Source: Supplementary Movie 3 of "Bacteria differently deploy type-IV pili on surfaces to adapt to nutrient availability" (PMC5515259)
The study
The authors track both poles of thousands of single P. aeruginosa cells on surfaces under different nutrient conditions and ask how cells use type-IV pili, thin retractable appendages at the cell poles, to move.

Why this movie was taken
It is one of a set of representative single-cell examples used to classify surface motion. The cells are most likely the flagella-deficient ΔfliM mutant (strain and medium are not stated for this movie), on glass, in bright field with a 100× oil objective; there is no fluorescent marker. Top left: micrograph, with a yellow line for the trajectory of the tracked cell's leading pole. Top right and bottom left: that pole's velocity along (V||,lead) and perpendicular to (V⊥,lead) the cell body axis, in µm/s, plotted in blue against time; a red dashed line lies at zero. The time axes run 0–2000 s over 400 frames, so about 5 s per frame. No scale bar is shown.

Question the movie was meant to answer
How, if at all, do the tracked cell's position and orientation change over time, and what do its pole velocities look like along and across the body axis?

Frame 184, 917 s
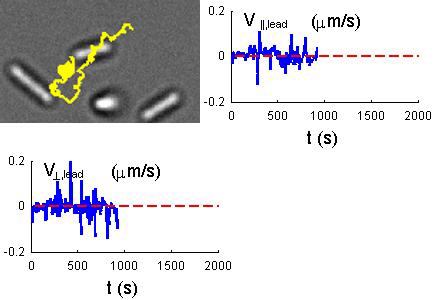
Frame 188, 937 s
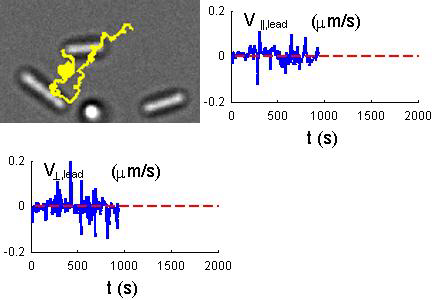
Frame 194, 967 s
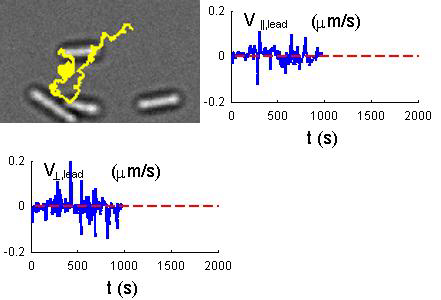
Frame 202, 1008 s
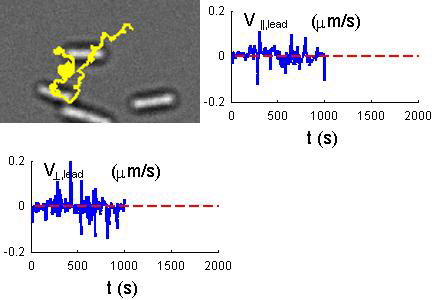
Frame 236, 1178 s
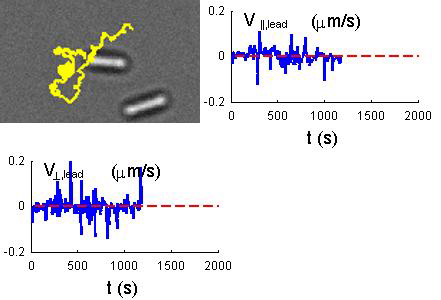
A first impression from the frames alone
The tracked cell seems to hold its marked end off the glass for minutes, then settles flat when its motion changes. Seen: between about 1008 and 1253 s the opposite end is bright and sharp while the marked end is faint with a broad halo, most strongly at 1143 and 1253 s. By 1313 s the whole rod is evenly bright and crisp, like the neighbour, and stays so in most later frames. The notes mention one brief lift at 1263 s, but the pattern looks longer. Inference: the cell backs up while attached mainly by the opposite end, then lowers the marked end, which can again grip and sweep round. This would support opposite-pole pulling during the retreat and would mean that some velocity spikes near 1170–1330 s come from tilt changing the projected pole position. The trajectory line partly covers the marked end, so overlay or uneven focus could mimic it.

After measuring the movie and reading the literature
Bacterium's "lifted end" is a drawing-overlay illusion
In this one movie, the bacterium that seemed to hold one end off the glass for minutes was close to flat as far as the pixels show: the yellow track drawn on the movie crosses the cell and hides that end.

What cannot be run first: without the unannotated movie, a focal series or TIRF, the end's height cannot be measured. Everything here concerns one cell, in pixels not covered by the yellow track.

A cell that lifts one end should look shorter from above. In the first part of the claimed window (frames 203-215) it does not: 7 of 7 sampled frames show full length, with two bright ends. Later, in frames 217-253, a simple fit did shrink from about 29 to a median 18.5 pixels. But an old stretch of track lies across the cell there, and the core stops exactly at it. Beyond the stroke the marked end can be seen. In the 22 of 37 frames where enough of it shows, its brightness is normal, 105.7 against 101.2 later.

The main control was the flat neighbour, moved to the same pose and hidden behind the same mask. It shrank the same way, 18.2 against 18.5 pixels, correlation 0.96; uncovered it was 28.9. So the pattern needs no tilt.

A second test asked whether tilt could be seen under the mask at all. Shortening the neighbour as a 30-degree tilt would was flagged in 13 of 13 frames of 217-242 and 4 of 4 of 243-250. The real cell was flagged in 1 of 13 and 2 of 4, the same as the flat control. Real tilted cells in Movie 5 also measure short and bright (9-21 pixels beside a flat cell of 32-34).

Three measurements go the other way. The marked end is slightly dimmer than in the flat control (gradient -6.1 against -0.1). Frames 243-250 give a length ratio of 0.91, between flat (0.93) and 15 degrees (0.89). The newest track points suggest about 7% shortening, though that measure misbehaves where the cell is plainly whole. A tilt below about 20 degrees, or a lift of a few frames, is therefore not excluded.

The inferred mechanism, opposite-pole pulling with tilt-made velocity spikes, loses its basis. Near 1175 s the marked end moves sideways in the plane. Which pole pulls is untested; pili are not visible.

The paper classes this cell as bipolar-attached wiggling, mean tilt at most 10 degrees, and Fig. 1d gives no tilt trace for it. Tilted one-pole crawling is already described there for other cells. Verdict: an overlay artefact, with nothing new left.

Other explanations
(a) Sustained lift of about 30 deg or more for minutes: about 2%. Simulated 30 deg was flagged in 7/7, 13/13, 4/4 and 5/6 frames of the four intervals; the real cell in 0/7, 1/13, 2/4 and 0/6, the flat control in 0/7, 1/13, 2/4 and 0/6.
(b) Mild tilt below about 20 deg, or a lift of a few frames: about 6%. For: the three contrary measurements above; 243-250 (0.91) falls between simulated flat (0.93) and 15 deg (0.89). Against: lengths 1.02-1.04 in 203-242 and 1.01 in 251-262. Not excluded. The simulation shortens the cell but does not model defocus.
(c) Focus drift: under 1%; the neighbour's fitted widths are steady.
(d) Codec bleed: 2-3 grey levels at 2-4 px from the line, too small to make the effect alone; may add to the slight dimming.
Tilt as cause of spikes near 1170-1330 s: not supported. At frames 234-238 the marked end moves about 7 px sideways, angle changes about 9 deg; at 264-268 angle changes about 6 deg, with length normal. In-plane motion is the simpler reading; single spikes were not matched one by one.

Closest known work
PMC5515259 (opened; nearest): one-pole tilted crawling and upright walking measured from projected length, in other cells; here the claimed tilt is not found, so nothing is left as new. PMC11125545 (opened, passages): crawling v walking by projected aspect ratio, transitions rare; agrees that flat is usual. PMC5385500 (opened, passages): pili model citing upright walking; no sustained lift in passages read. PMC4263163 (abstract only): slingshot crawling; differs.

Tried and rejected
Checks failed (panel bounds, start positions). The synthetic control in a check read a wrong column and is discarded; a check replaces it. The shrinking length in a check first seemed to support the finding, but the masked flat neighbour does the same. The agreement of free and expected length in checks could have come from the start value, so a check tested it: the same fit does recover imposed 30 and 45 deg tilts under the mask. Overlay-tip distances are too few and biased for a tilt trace. Focus drift and codec bleed rejected as main causes.

